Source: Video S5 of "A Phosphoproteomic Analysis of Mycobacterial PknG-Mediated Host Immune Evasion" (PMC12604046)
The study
The authors infect cultured mouse RAW 264.7 macrophages with Mycobacterium bovis BCG, either wild-type or lacking the kinase PknG, and compare host protein phosphorylation early in infection.

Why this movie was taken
It is a live-cell check of the infection conditions. Macrophages grown to about 70% confluence in a glass-bottom dish were given GFP-labelled wild-type BCG at a multiplicity of infection of 4. Green is GFP in the bacteria; grey is transmitted light (bright-field, DIC objective), which shows the unlabelled macrophages. Single panel, Zeiss 880 confocal, 63x oil objective. Imaging began 8 min after infection; the printed clock (h:min:s) runs from 00:08:00 to 01:12:31 over 50 frames, averaging about 79 s apart. The paper does not say whether free bacteria were washed away for this imaging. No scale is given.

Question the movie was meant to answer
Where are the green bacteria relative to the macrophages over time, and does this change during the recording?

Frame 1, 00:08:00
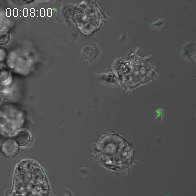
RAW 264.7 macrophages are professional phagocytes: their surface receptors bind a microbe, actin drives membrane around it, and the resulting phagosome normally matures by fusing with lysosomes. Pathogenic mycobacteria and BCG resist that last step. Work elsewhere implicates the kinase PknG, which these wild-type bacteria carry, in blocking phagosome-lysosome fusion. This movie probes the earlier steps, asking whether bacteria meet, stick to and enter macrophages within about an hour. GFP marks bacteria but does not report phagosome maturation.

At 8 min the infection appears to be mostly at the encounter stage. The brightest BCG form a compact clump on open glass, touching no macrophage; mycobacteria clump readily because of their waxy envelope. Fainter GFP sits at the margins of several macrophages, including the large cell at the lower left and the one with a clear round nucleus and prominent nucleolus. These bacteria may be bound or just entering; one optical plane cannot tell. No bright GFP lies well inside a cell body.

The spread macrophages look viable and well attached, with granular, vesicle-rich cytoplasm. The central one extends spiky protrusions and folds, probably actin-based, that could catch bacteria. Rounder cells pile up at the left, partly above the focal plane, so bacteria on them could be missed.

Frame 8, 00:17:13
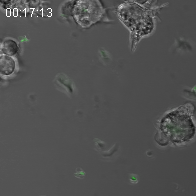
The infection moves from encounter toward cell association. A macrophage edges into view at the right from 13:16 and already carries GFP, so its first contact with these bacteria is not seen. At 14:35 a bright BCG bundle projects from its margin; by 15:54 the GFP lies within the cell outline, dimmer, and it spreads over the cell body by 17:13. Uptake would fit, but so would bacteria lying on the surface, and the dimming probably means they left focus.

The upper macrophage keeps a small, faint GFP spot at one place on its margin, beside a rounded dark neighbour, in every frame since 08:00. A bound bacterium would explain this, as would one stuck to the glass there. A second spot shows over its body only at 15:54 and 17:13.

Several macrophages shift by up to most of a cell width between frames, in different directions, while the upper cell and fixed specks on the glass stay put, which excludes stage drift. This is fast for macrophage crawling, so loosely held cells may also be jostled by the medium; my earlier "well attached" was too confident.

Free BCG clumps drift and brighten or fade, probably by tumbling through focus. One stays beside a smooth, round cell without visible engulfment.

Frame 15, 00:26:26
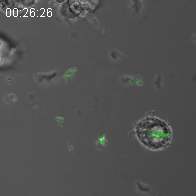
One macrophage is now firmly holding a large BCG bundle and may be drawing it inside. From 17:13 the right-hand cell can be followed continuously, and its GFP travels with it, so these bacteria are bound or internalised, not passing by. The signal brightens again by 19:51, supporting the earlier reading that its dimming was a focus effect.

The bacteria lie in an elongated bundle, as waxy mycobacteria often do. Its tip projects past the cell edge at 19:51 and 21:10, then sits at or just within the margin by 26:26. Meanwhile the cell goes from two-lobed to round by 23:48, keeping fine surface projections. Actin-driven membrane advancing over the bundle would fit, but so would weaker adhesion or a tilt of the cell, and one plane cannot show that the phagosome has closed.

The upper macrophage is cut by the edge of the view, yet the faint GFP spot on its margin persists to 26:26, weakening only at 21:10. This is a small but lasting contact, without visible entry. The spot seen over its body at 17:13 does not return. Many BCG clumps remain free and drifting, so uptake is far from complete.

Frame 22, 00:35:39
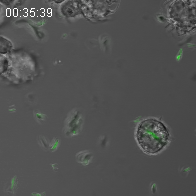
The round macrophage keeps its grip on the BCG bundle for the whole interval, but entry is not a steady inward pull. The bundle's tip projects past the cell margin again at 27:45 and 29:04 and stays at the edge through 34:20, so my reading of it being drawn in by 26:26 was premature. Only at 35:39 does the GFP streak lie wholly within the outline, its tip about a sixth of a cell width inside. That could be late engulfment of a long, stiff cargo, which in other systems can slow or stall phagocytosis, or simply a tilt of cell or bundle. Meanwhile the cell's surface projections become less conspicuous, and another small GFP clump appears at its margin.

Elsewhere, the upper macrophage repeatedly reshapes its ruffled edge, probably by actin remodelling, and its faint margin spot is lost after 29:04. A spiky macrophage enters at the upper right with a weakly fluorescent clump, probably BCG, beside its protrusions. Neither shows clear internal GFP.

Many free clumps change position between frames, as expected for drift in the medium, but a thick, GFP-dim bundle hardly moves from 33:01 to 35:39. Some BCG have therefore settled or stuck to the glass, and the medium around them is nearly still.

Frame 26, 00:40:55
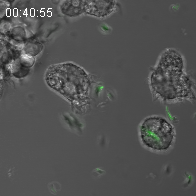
The round macrophage has drawn in the exposed end of its BCG bundle, though the whole bundle may have shifted across the cell. The end that projected until 34:20 stays inside the outline from 35:39 and lies about a third of a cell width in by 40:55. The other end, however, now reaches the opposite margin. Internalisation is more likely than before, but bacteria lying above or below the cell remain possible. The small clump at its margin at 35:39 is gone by 36:58, so that contact did not hold. Another bundle comes close to the margin at 39:36, and at 40:55 an elongated bundle lies between this cell and its spiky neighbour.

A second macrophage leaves the crowded group at the left, detaching by 39:36 with a smooth rear and a ruffled, spiky front. This polarity and steady advance suggest actin-driven crawling. By 40:55 its front has reached the thick, GFP-dim bundle, which has stayed nearly in place since 33:01, so the cell has come to the bacteria and not the reverse. None is clearly inside. Bacterial or host chemoattractants could guide the cell, though chance or escape from crowding would look the same.

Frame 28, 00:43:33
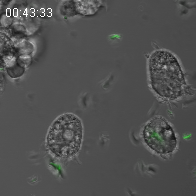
The second macrophage seems to push the thick BCG bundle along instead of engulfing it. The bundle had lain almost still for six frames; once the cell's front meets it at 40:55 it moves more than a cell length by 43:33, staying just ahead of the advancing, spiky side. A dim clump on the glass nearby hardly moves, and the round macrophage moves little, so a general current is an unlikely cause. Active crawling with pushing or sticky contact fits better, though the pace is fast for macrophages. No GFP is visible inside.

The round macrophage elongates while its BCG signal stays within the outline, one end near the margin it reached at 40:55. The streak becomes patchier and dimmer, more likely from tilt or focus than killing. The bundle between it and its spiky neighbour is not visibly captured.

The upper macrophage extends a thin ruffle at 42:14 and withdraws it by 43:33. A small GFP spot shows again at the place on its margin where one sat from 08:00 to 29:04, so that contact was probably out of focus in between.

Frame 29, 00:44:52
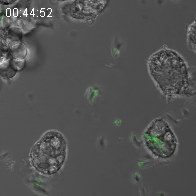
The second macrophage and the BCG bundle ahead of it keep travelling as a pair, with the bundle still just outside the cell's leading edge after both move about half a cell length. Their spacing is almost unchanged since 42:14, and a dim clump nearby stays put, so pushing or adhesion is more likely than repeated chance meetings or a shared current. No GFP has clearly entered. The cell becomes two-lobed, its projections are less evident, and its central nucleolus-like body gives way to several clear, rounded compartments, possibly vacuoles. Such a rapid change inside suggests a turn or a new focal plane, so the cell may be rolling as well as crawling.

The round macrophage keeps its bundle, whose GFP is brighter and streak-like again, supporting tilt or focus over killing as the cause of the dimming. One tip now clearly reaches the cell margin, but it is the end opposite the one that projected until 34:20. The first end remains well inside, so the bundle has moved across the cell or been re-angled, and complete engulfment remains unproven. More clumps lie nearby without visible capture, while the upper macrophage re-extends its ruffled edge.

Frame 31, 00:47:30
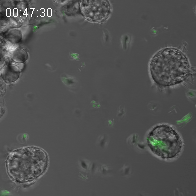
The second macrophage still drives the BCG bundle ahead of it without capturing it. Fine, probably actin-based projections extend around the advancing side at 46:11, and the bundle keeps about the same distance from the cell as before, even though a narrow gap shows between them. Nearby clumps on the glass do not follow, which argues against shared flow; thin projections too fine to resolve could bridge the gap. By 47:30 the bundle is partly out of view. The cell rounds again and its vacuole-like compartments become less distinct, consistent with turning or a focus change.

The spiky macrophage rounds up by 46:11, probably by retracting its spread edge through actomyosin contraction. Fine processes persist at its margin, and no clear GFP lies inside.

The round macrophage retains its BCG. At 46:11 the streak reaches the margin beside another GFP clump. By 47:30 a dim clump lies about a third of a cell width away instead, so this contact can come apart, while the retained signal is more compact. Tilt or rearranged cargo would fit, but closure remains unproven. Free clumps persist, so external bacteria still outnumber convincing uptake events.

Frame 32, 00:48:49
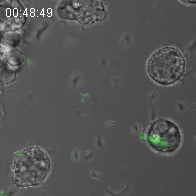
Contacts between BCG and macrophages are increasing, but none has visibly become a new uptake. The round macrophage keeps its BCG, now an elongated streak running from the margin into the cell outline, while another GFP clump sits just outside that same margin. A gap separated this clump from the cell at 47:30, so it has probably docked separately, although a flexible end of a longer bundle could also swing back. GFP within the outline is about twice as strong as at 40:55. Much of that is probably recovered focus, since the bundle was nearly as bright around 27:45, so added bacteria are possible but not shown. Two clear, rounded compartments beside the streak could be vacuoles or macropinosomes.

The second macrophage moves only slightly, and a thin GFP-bearing streak now touches its upper margin, consistent with early binding. This may be the free clump seen just above it at 47:30, now turned edge-on.

The upper macrophage has a broad, irregular outline with a ragged protruding edge, probably from actin-driven ruffling, though its close neighbour may contribute. The formerly spiky macrophage stays rounded and GFP-free. One bundle lies close to the crowded group without clear contact.

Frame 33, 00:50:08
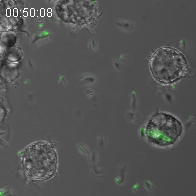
Two BCG contacts now look more like adhesion, though neither has become visible uptake. The round macrophage shifts slightly and its outer clump shifts with it, staying against the same margin, which makes real binding likelier than a chance neighbour. Inside its outline, the GFP streak now spans almost from one margin to the other. The cargo may be nearly as long as the cell is wide, which would help explain the unsteady entry, but tilt into the focal plane could also lengthen it.

The second macrophage moves by about a quarter of its width and keeps its GFP-bearing bacteria, now about 20 degrees farther round the margin. That fits early binding with a slight turn of the cell or of its surface. A second small GFP spot appears at the opposite margin.

The upper macrophage extends lacy ruffles, probably actin-driven, without visibly catching bacteria there. The formerly spiky macrophage gains a small GFP spot just outside its lower margin.

Near the crowded group, a bundle previously almost GFP-dark now shines brightly. This is probably the same bundle tumbling into focus, so GFP alone undercounts the free bacteria.

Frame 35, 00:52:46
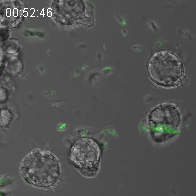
A third macrophage moves rapidly into a group of free BCG clumps. Its ruffled edge enters at 51:27, and by 52:46 it has advanced about a cell length, with clumps around its broad front and a narrow, granular lobe behind. That shape fits a crawling cell with a retracting rear, although so fast a shift leaves room for carriage by the medium. GFP lies in or beside the frontal folds, without clear entry.

The second macrophage keeps its BCG and the contact keeps moving round it. At 51:27 its margin is notched around the bacteria, like an early phagocytic cup. By 52:46 the notch is gone and only a faint GFP patch remains, just inside the margin and slightly farther round in the same direction as before. That suggests bacteria still attached but mostly out of focus, and cannot show uptake. The formerly spiky macrophage loses its lower contact.

The round macrophage's streak now crosses its full width, with a tip at or just past the margin as the cell tapers. This supports a cargo too long to enclose easily, or one lying across the cell. The upper macrophage withdraws its lacy ruffles, then extends a broader sheet.

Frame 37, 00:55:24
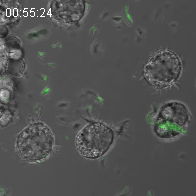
Contact is still not turning into visible entry. The third macrophage draws in its rear lobe and rounds up by 55:24, probably by actomyosin contraction, while a fan of long, fine projections appears along its side; some of these dark strands could be GFP-dim bacteria. The GFP at its front is gone by 54:05 and none lies inside, so its earlier contact was probably transient.

The second macrophage, now at the lower left, shows a thin BCG streak at its lower margin by 54:05 and two small spots there by 55:24. These lie farther round the margin in the direction followed since 48:49, so they are probably the bacteria already bound, not new arrivals. Turning of the cell, or movement of its surface, could carry them.

The round macrophage keeps both its bundle and its outer clump, but the streak crosses a groove between two lobes and its tip reaches past the margin. The bundle may lie in an open fold rather than a closed phagosome.

The upper macrophage loses its broad sheet and shows a brief, bleb-like bulge, while the formerly spiky cell re-extends fine projections. More clumps appear near the crowded group, too quickly for slow-growing BCG to have multiplied, so drift is likelier.

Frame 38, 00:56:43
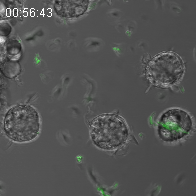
The round macrophage keeps hold of both its BCG bundle and the outer clump as all three shift together, which strengthens the case for lasting attachment. The groove between its lobes is less distinct and the outline rounder. Membrane closing over the bundle would do this, but so would a slight turn. The streak still runs from margin to margin, one end close to the outer clump, so the two could be one long aggregate only partly enclosed.

The second macrophage, at the lower left, moves over half its width, while the third moves a shorter distance the other way, arguing against a uniform current. The second cell keeps only a small GFP spot, again farther round its margin in the same direction. With this many steps one way since 48:49, bound BCG carried round by the cell is likelier than repeated replacement by new bacteria. The third macrophage's fan gives way to a few spikes, without internal GFP.

Most clumps beside the crowded group disappear without matching GFP gains in nearby cells, so drift or defocus is likelier than uptake. A large branched bundle also arrives, free of any macrophage.

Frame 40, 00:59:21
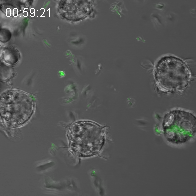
The second macrophage, at the lower left, now gives the movie's best evidence for BCG bound and carried round a cell. Its GFP spot keeps its place on the margin at 58:02, then moves on by about 55 degrees by 59:21, making roughly 250 degrees in one direction since 48:49. This favours turning of the cell, or flow of its surface, over a chain of replacement bacteria, though the larger final streak could include a newcomer. It lies at the edge, so entry is unproven.

The round macrophage's outer clump appears continuous with the inner streak at 58:02. By 59:21 two outer patches sit beside the same margin while the streak still nearly spans the cell. This supports a long or branched aggregate only partly enclosed.

Elsewhere contacts remain brief. A bundle touches the crowded group at 58:02 but not at that site by 59:21. The third macrophage moves near the branched bundle and redistributes its fine, probably actin-based projections without capturing it. That bundle, if the same one, then loses most of its GFP, probably by leaving focus.

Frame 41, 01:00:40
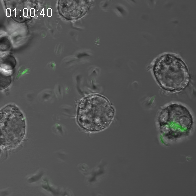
The round macrophage still holds its BCG, but its outer contacts are being rearranged. Its inner streak is shorter and now ends inside the right margin, fitting further engulfment, or a tilt of a cargo that earlier spanned the cell. Of the two outer patches, one curved GFP streak remains, lying along a pale lobe at the lower margin. Membrane could be spreading along it, though a bleb or a turn of the cell could look the same. A free bundle nearby may be the lost patch, so not everything outside was firmly bound.

The lower-left macrophage moves by about half its width, but its GFP shrinks to a spot at nearly the same angle on its margin. Rolling has therefore not visibly continued, and defocus or partial detachment could explain the loss.

The third macrophage travels most of a cell width and loses most of its long projections. It comes up against weakly fluorescent clumps without internal GFP. The formerly spiky cell's projections also become less conspicuous.

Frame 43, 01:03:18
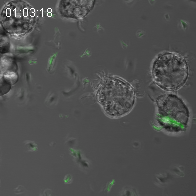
The round macrophage retains its BCG, but engulfment still looks incomplete. Its inner GFP streak lengthens again by 01:01:59 and spans the cell by 01:03:18, with one end at or just past the margin, so tilt explains the earlier shortening better than my suggestion of further engulfment. The pale lobe is gone by 01:01:59, yet the outer clump remains outside, which weakens the idea of membrane spreading along it. That clump stays at the same margin while the cell shifts and elongates, supporting adhesion or continuity with the inner bundle. The macrophage now touches its formerly spiky neighbour, without visible transfer of bacteria.

The third macrophage shows fine projections around its margin at 01:01:59, then mainly a tuft beside a BCG clump and a smaller group opposite. This probably reflects actin remodelling, turning or focus; no GFP enters. The lower-left macrophage leaves view, so the fate of its bound BCG is unknown. Many bright clumps remain free.

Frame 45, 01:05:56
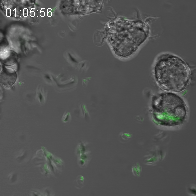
The round macrophage now gathers its outer BCG closer, a modest gain for engulfment. The clump that projected past its lower margin lies along the cell edge by 01:04:37 and appears as a dim arc there by 01:05:56, as the cell rounds up. Membrane closing around it would fit, but so would cell rotation. The inner streak becomes patchier and ends inside the outline, though earlier shortenings reversed. Clear, vacuole-like compartments flank it.

The third macrophage travels well over a cell width away from its BCG clump, so that contact did not hold. Its broad front bears long, probably actin-based projections and its rear is smooth and tapered, which fits directed crawling, with carriage still possible. A tiny GFP spot touches the front by 01:05:56.

At the crowded group, an out-of-focus macrophage appears around a BCG bundle by 01:04:37, then looks ragged and fan-shaped as the GFP fades. Capture is possible, but the bundle could simply lie above or below it.

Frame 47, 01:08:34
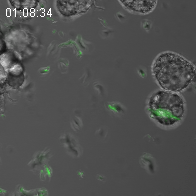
The round macrophage keeps its BCG but has not secured the outer part, so the gain I suggested at 01:05:56 does not hold. At 01:07:15 a ragged GFP tail projects past the left margin, seemingly continuous with the inner streak. By 01:08:34 the tail is shorter, while the streak runs margin to margin. The two vacuole-like compartments keep roughly their positions, so large in-plane rotation is unlikely. A flexible outer end swinging on a partly enclosed aggregate fits better, though tilt or further drawing-in could also shorten the tail.

The third macrophage continues in the direction of its former broad front, and only its smooth rear margin remains in view by 01:08:34. Persistent direction favours crawling, though no internal GFP appears. The formerly spiky neighbour broadens and tapers away from the round cell, keeping contact; the GFP rod near their junction is gone.

At the crowded group, the blurred macrophage rounds up without a distinct bundle inside, leaving capture unsupported. A long, bent BCG aggregate nearby remains free.

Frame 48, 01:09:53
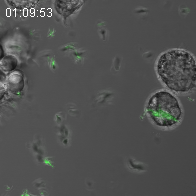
The round macrophage still has not finished enclosing its BCG. The streak again runs margin to margin, and a faint GFP tuft reappears just outside the left margin. This makes drawing-in an unlikely reason for the shorter tail at 01:08:34, and a loose outer end moving in and out of focus fits better, though a newly arrived small clump could look similar. The right-hand vacuole-like compartment becomes less distinct, so a slight tilt is possible.

At the crowded group, a dim BCG rod now overlies the blurred macrophage, reopening possible contact. The rod looks sharper than the cell, so it probably lies in a different plane rather than inside. A bright GFP spot at the lower margin of a rounded neighbour could be new binding, but one frame cannot establish this.

The upper macrophage tapers into a short, pointed process, probably by actin-based reshaping, while the formerly spiky cell rounds up. The third macrophage is now completely out of view. The bent aggregate nearby changes shape but stays free.

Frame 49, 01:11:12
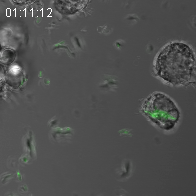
The round macrophage reshapes around its BCG, lengthening and parting from its formerly spiky neighbour, so that contact was not a lasting junction. Fine projections and a ruffled edge, probably actin-based, now line its left side where the loose GFP tuft lay. The tuft is gone: it may have been drawn in, left focus or broken off, and a free GFP clump now lies a short way off. The bundle forms a thicker, patchier band between rounded, clear compartments, with its right end inside the outline but its left tip still at the margin. That arrangement fits cargo within the cell or a deep fold, but closure remains unproven.

At the crowded group, the rounded macrophage still carries GFP, now a curved streak along its lower right margin, which strengthens the case for binding there. The rod over its blurred neighbour is gone, favouring chance overlap. The upper macrophage replaces its pointed process with a broad edge and a tuft of fine projections, without clear capture. Many BCG clumps remain free.

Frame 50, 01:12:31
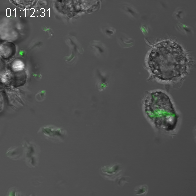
The formerly spiky macrophage regains fine projections around most of its rounded margin, and a thin strand now links it to a GFP-bearing BCG clump. This could be a filopodium catching bacteria, or a GFP-dim tail of the clump touching the cell; one frame cannot separate them. In other macrophages, filopodia can hold E. coli for up to 40 minutes, but pick-up from a surface needed a following lamellipodium (PMC3791455).

The round macrophage keeps its BCG band, whose right end is back at the margin, so closure is still unproven. A separate GFP patch lies within its upper outline, perhaps the lost tuft drawn in, or bacteria on top.

At the crowded group, the GFP streak has left the rounded macrophage's edge and small GFP spots lie just beyond it, so the binding I favoured at 01:11:12 was probably transient. The upper macrophage loses its tuft and broadens sideways.

At the end, one macrophage in view carries BCG convincingly. Its load holds more than half of the in-focus GFP, but most separate clumps remain free, and many of those are too dim or out of focus for GFP to count fully.

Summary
Macrophages take up microbes by binding them with surface receptors and driving membrane around them with actin. Here, encounter and binding are easier to see than entry. At 00:08:00, BCG lie in a free clump or as faint GFP at a few cell margins. One macrophage comes into view at about 00:13:16 already carrying BCG and, trackable from 00:17:13, holds a bundle to 01:12:31. The bundle's exposed end projects until about 00:34:20 and then lies inside the outline, but by 00:40:55 to 00:44:52 the opposite end reaches the opposite margin. A further clump docks there from 00:48:49, and by 00:52:46 the bundle spans the whole cell. Full enclosure is never shown, so this looks like a long or composite aggregate partly engulfed or held in a fold.

Other macrophages bind BCG without visible uptake. The upper one has a faint spot at one place on its margin from 00:08:00 to 00:29:04. A second macrophage crawls into a bundle that had lain almost still, pushes it ahead for several minutes, then carries other BCG round its margin in one direction from 00:48:49 to 00:59:21 before leaving view. Fixed specks on the glass and some settled clumps stay put while cells travel, so stage drift and a general current do not explain the movement. More free clumps come into view, too quickly for growth, so drift or settling is likelier.

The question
The movie answers partly. Bacteria begin mostly free or at macrophage margins (00:08:00), and one macrophage later holds a large bundle overlapping its body (00:43:33, 00:52:46, 01:03:18, 01:12:31). Because GFP and cell move together for almost an hour, lasting association is clear. Location inside the cell is probable for part of the bundle but unproven, since one focal plane cannot separate internal bacteria from those above, below or in an open fold. By the end this cell holds more than half of the in-focus GFP, yet most separate clumps are still free. The movie therefore shows association within the hour, but not efficient or synchronous uptake, and with so few cells it gives no reliable rate. Another field of the experiment (Video S1) shows a clump pass from contact to within a macrophage's outline in about 4 min, with the same one-plane limit, so slow entry is not general.

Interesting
1. *Stalled engulfment of a long aggregate.* Repeated exposure of first one end and then the other, and a bundle as long as the cell is wide, suggest frustrated phagocytosis, which could prolong receptor signalling. In THP-1 macrophages, stiff wires stall only at about 14 µm or more (PMC3724483), and J774 macrophages held mycobacterial clumps in vesicles by 3 h (PMC5047892), so this one might still close later. Moderately sure of incomplete enclosure, less of its cause. Test with z-stacks, membrane and actin reporters, antibody staining of external bacteria before permeabilisation, and dispersed versus clumped BCG.

2. *Uneven, asynchronous exposure.* One macrophage holds a large bundle while neighbours show little or none, and clumps keep arriving. Bulk phosphoproteomics might then average infected, touched and bystander cells. Fairly sure of unevenness in this field; its generality is unknown. Test by counting bacteria per cell in many fields over time, spinning bacteria down to synchronise contact, and sorting GFP-positive from GFP-negative cells.

3. *Contact without capture.* The second macrophage displaces a settled bundle by almost three cell widths between 00:40:55 and 00:47:30 without ingesting it, then carries smaller BCG through about 250 degrees of its margin. Fairly sure of the displacement and the one-way movement; whether the whole cell turns or its surface flows is open. Test with a membrane marker and faster z-stacks.

4. *A strand linking a macrophage to a clump.* At 01:12:31 this could be a filopodium holding BCG, or a GFP-dim bacterial tail. Low confidence, from one frame. Test with faster imaging of LifeAct-expressing cells, with and without actin inhibitors.

